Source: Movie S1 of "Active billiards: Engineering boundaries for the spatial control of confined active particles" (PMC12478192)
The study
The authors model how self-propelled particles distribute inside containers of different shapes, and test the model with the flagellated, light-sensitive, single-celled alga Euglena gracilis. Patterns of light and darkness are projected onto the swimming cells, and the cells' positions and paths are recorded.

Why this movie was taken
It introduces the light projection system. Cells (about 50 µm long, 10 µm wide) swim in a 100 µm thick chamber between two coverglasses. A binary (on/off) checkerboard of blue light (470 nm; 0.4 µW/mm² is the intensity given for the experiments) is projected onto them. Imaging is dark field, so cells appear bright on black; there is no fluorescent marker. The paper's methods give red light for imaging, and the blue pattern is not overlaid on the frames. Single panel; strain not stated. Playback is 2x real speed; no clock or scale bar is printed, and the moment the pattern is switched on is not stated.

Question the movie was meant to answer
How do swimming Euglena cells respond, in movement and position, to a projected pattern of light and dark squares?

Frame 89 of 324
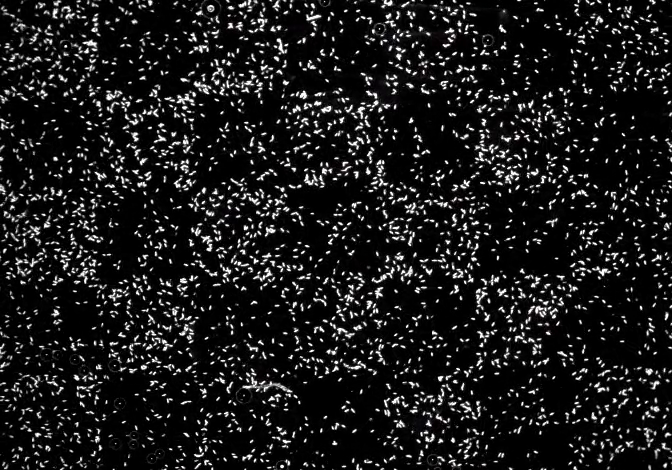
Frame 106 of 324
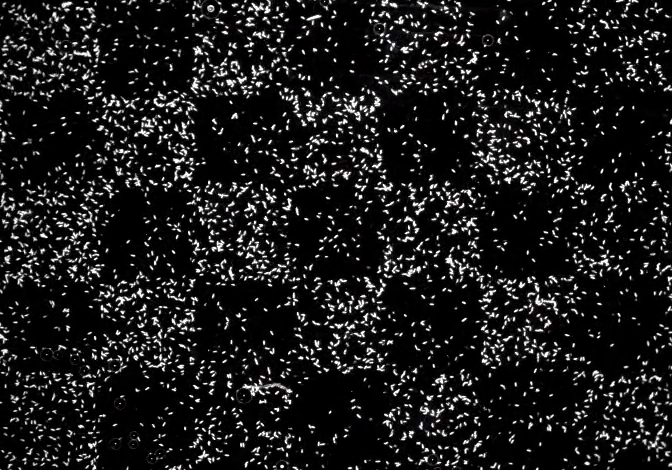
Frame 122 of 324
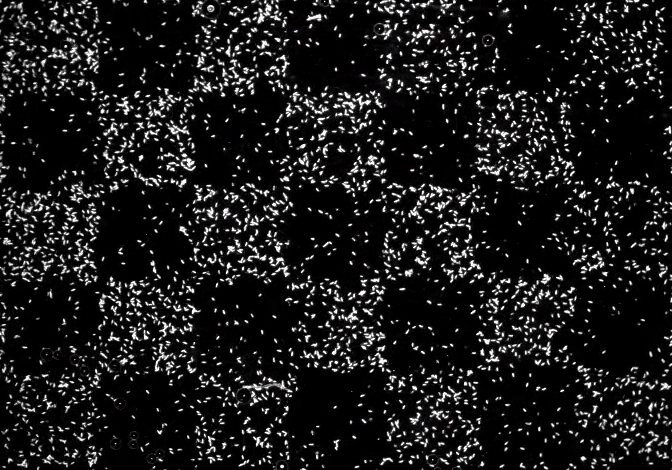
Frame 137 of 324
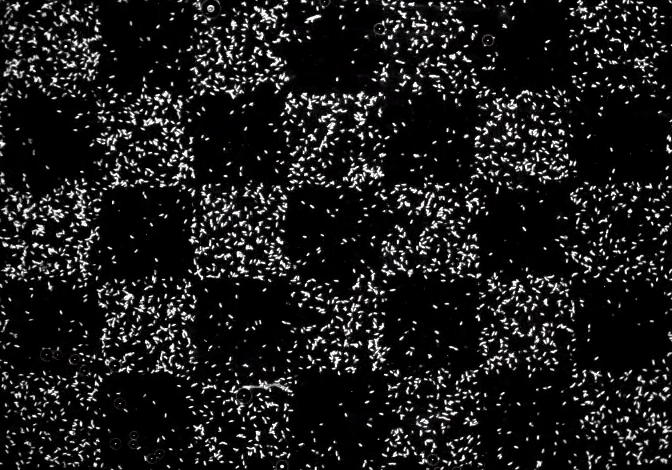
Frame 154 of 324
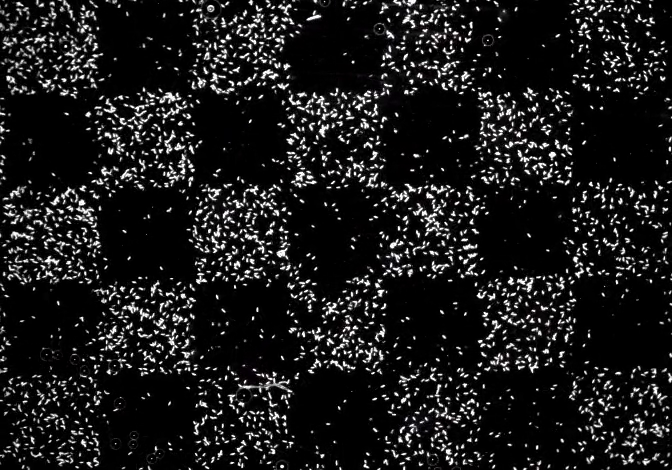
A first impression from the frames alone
A rim of cells appears during filling, then disappears; no lasting wall accumulation. In frames 65-106 cells outline several crowded squares as bands or loose rings, with a hollow interior in some (clear in the close-up at frames 93-102). Later the squares look evenly filled, and the notes measure a flat average density from half a body length inside the border after about frame 220. Self-propelled particles commonly accumulate at solid walls, so a confining border without a lasting dense layer is notable. The light border may reorient swimmers inward soon after contact, so that dwell time at the edge is short. The transient rim may be the front of newly arrived cells, or a slower early turn that quickens as cells adapt.

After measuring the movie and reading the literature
Light squares fill from their edges inward
When a light pattern traps swimming Euglena, the lit squares briefly look ringed, most likely because newcomers enter from all sides while residents are turned back, and the ring fades as the middle fills.

Three tests that the cause needs could not be run: following individual cells from dark square to rim (tracks are too short), timing from a known switch-on, and comparison with a solid wall. The ring is seen; its cause is inferred.

In this one movie, 16 of 18 lit squares had a denser rim than core at frames 61-100, mean ratio 1.36 (CI 1.22-1.51); at the end only 8 of 18 did, mean 0.99 (0.93-1.04). Correcting for overlapping cells changes neither result, and shifted grids show no ring. The ring starts at about frames 37-49, peaks near 80 and is gone by about 139.

The likeliest biology is one-way filling. Euglena turns back when it swims from light into dark but enters light freely. Residents stay in while neighbours stream through every side. That predicts density 1.5 just inside the border and 0.5 just outside, with the middle unchanged at first; the measured values are 1.52-1.56, 0.54-0.56 and about 1.1. At frames 61-80 inward swimmers at the rim were up 52% and outward ones 1%, and mobile cells did not slow. Simulated non-interacting swimmers give a passing ring of similar height.

Several measurements do not fit. The real core fills about 30 frames later than simulated, the dark core empties faster, and no extension tried improved the fit. Outward swimmers were up 21-26% at frames 81-120. Rim swimmers already leaned inward in my reference frames, and turning back set in gradually. One-way filling is therefore the main cause at about 80%, not a full account.

The first reader's slower early turn has weak, mixed support. Completed edge visits were longer early (41 against 35 frames, p=0.057), but only 55 of 339 and 97 of 674 visits were complete, and estimates allowing for broken tracks show no shortening.

The flat late profile is the source paper's own result for simple shapes. Its Fig. S1 shows that raw circle data keep a ring of turning and low-persistence cells, later filtered out; unfiltered Movie S3 has an edge excess of about 1.13. So the missing late rim is claimed only for these 18 squares. The nearest paper, on light-powered E. coli, already shows edge-first filling of a projected pattern, by stopping rather than turning. What remains new is a small one: the same kind of transient, measured in Euglena that turn at light borders.

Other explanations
(a) Slower early turning at the edge that quickens with adaptation: about 12% as main cause, perhaps 25% as a contributor. For: completed edge visits lasted a median 41 frames early (55 completed of 339 visits, frames 21-100) and 35 late (97 of 674, frames 161-280); bootstrap CI 1-11 but rank test p=0.057. Against: estimates allowing for broken tracks show no shortening (50-55 early where defined, 56-88 late); 5 extra frames would add only about 9% at the rim; and the excess was inward, not balanced. With most visits unfinished this test is weak either way.
(b) Overlap, saturation or chance: about 2%. Coverage correction, shifted grids and pre-response frames speak against it.
(c) Gradual onset of turning back: probably present alongside filling; no version simulated improved the fit.
(d) Pausing or attraction at the border on entry: about 6%. Could explain the late core, but mobile cells did not slow and the simulated entry pause fitted worse (rms 0.226).

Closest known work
Nearest: PMC5823856 (opened, passages), light-powered E. coli; an edge forms first just inside a newly darkened strip, seen as twin density peaks, then broadens and fills it. Same: edge-first filling of a projected pattern. Differs: cells stop rather than turn, spread is diffusive, other organism. PMC12478192 (source, opened): same cells and borders, steady near-flat density, no transient profile. PMC11499643 (opened): cyanobacterial filaments fill a light patch evenly, then form a lasting ring. PMC4838927 (opened): Euglena in blue-lit squares, counts per square, no profile in passages read. PMC9986316 (opened): Euglena around a light step, boundary zone omitted. PMC5199022 (opened): Euglena flux along light gradients. Left as new: only the measured transient rim for Euglena turning at light borders, with its inward-heading excess, in one movie.

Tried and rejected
Hidden late rim from overlap; chance clustering (shifted grids and bootstrap). First tracking used whole-pixel positions, biased direction counts and gave few edge visits; replaced by subpixel tracks. Ramped response, penetration, entry pause and longer turning did not improve the fit overall. Following each rim cell to its square of origin was not possible. Frame rate and pixel size are not given, so times stay in frames.

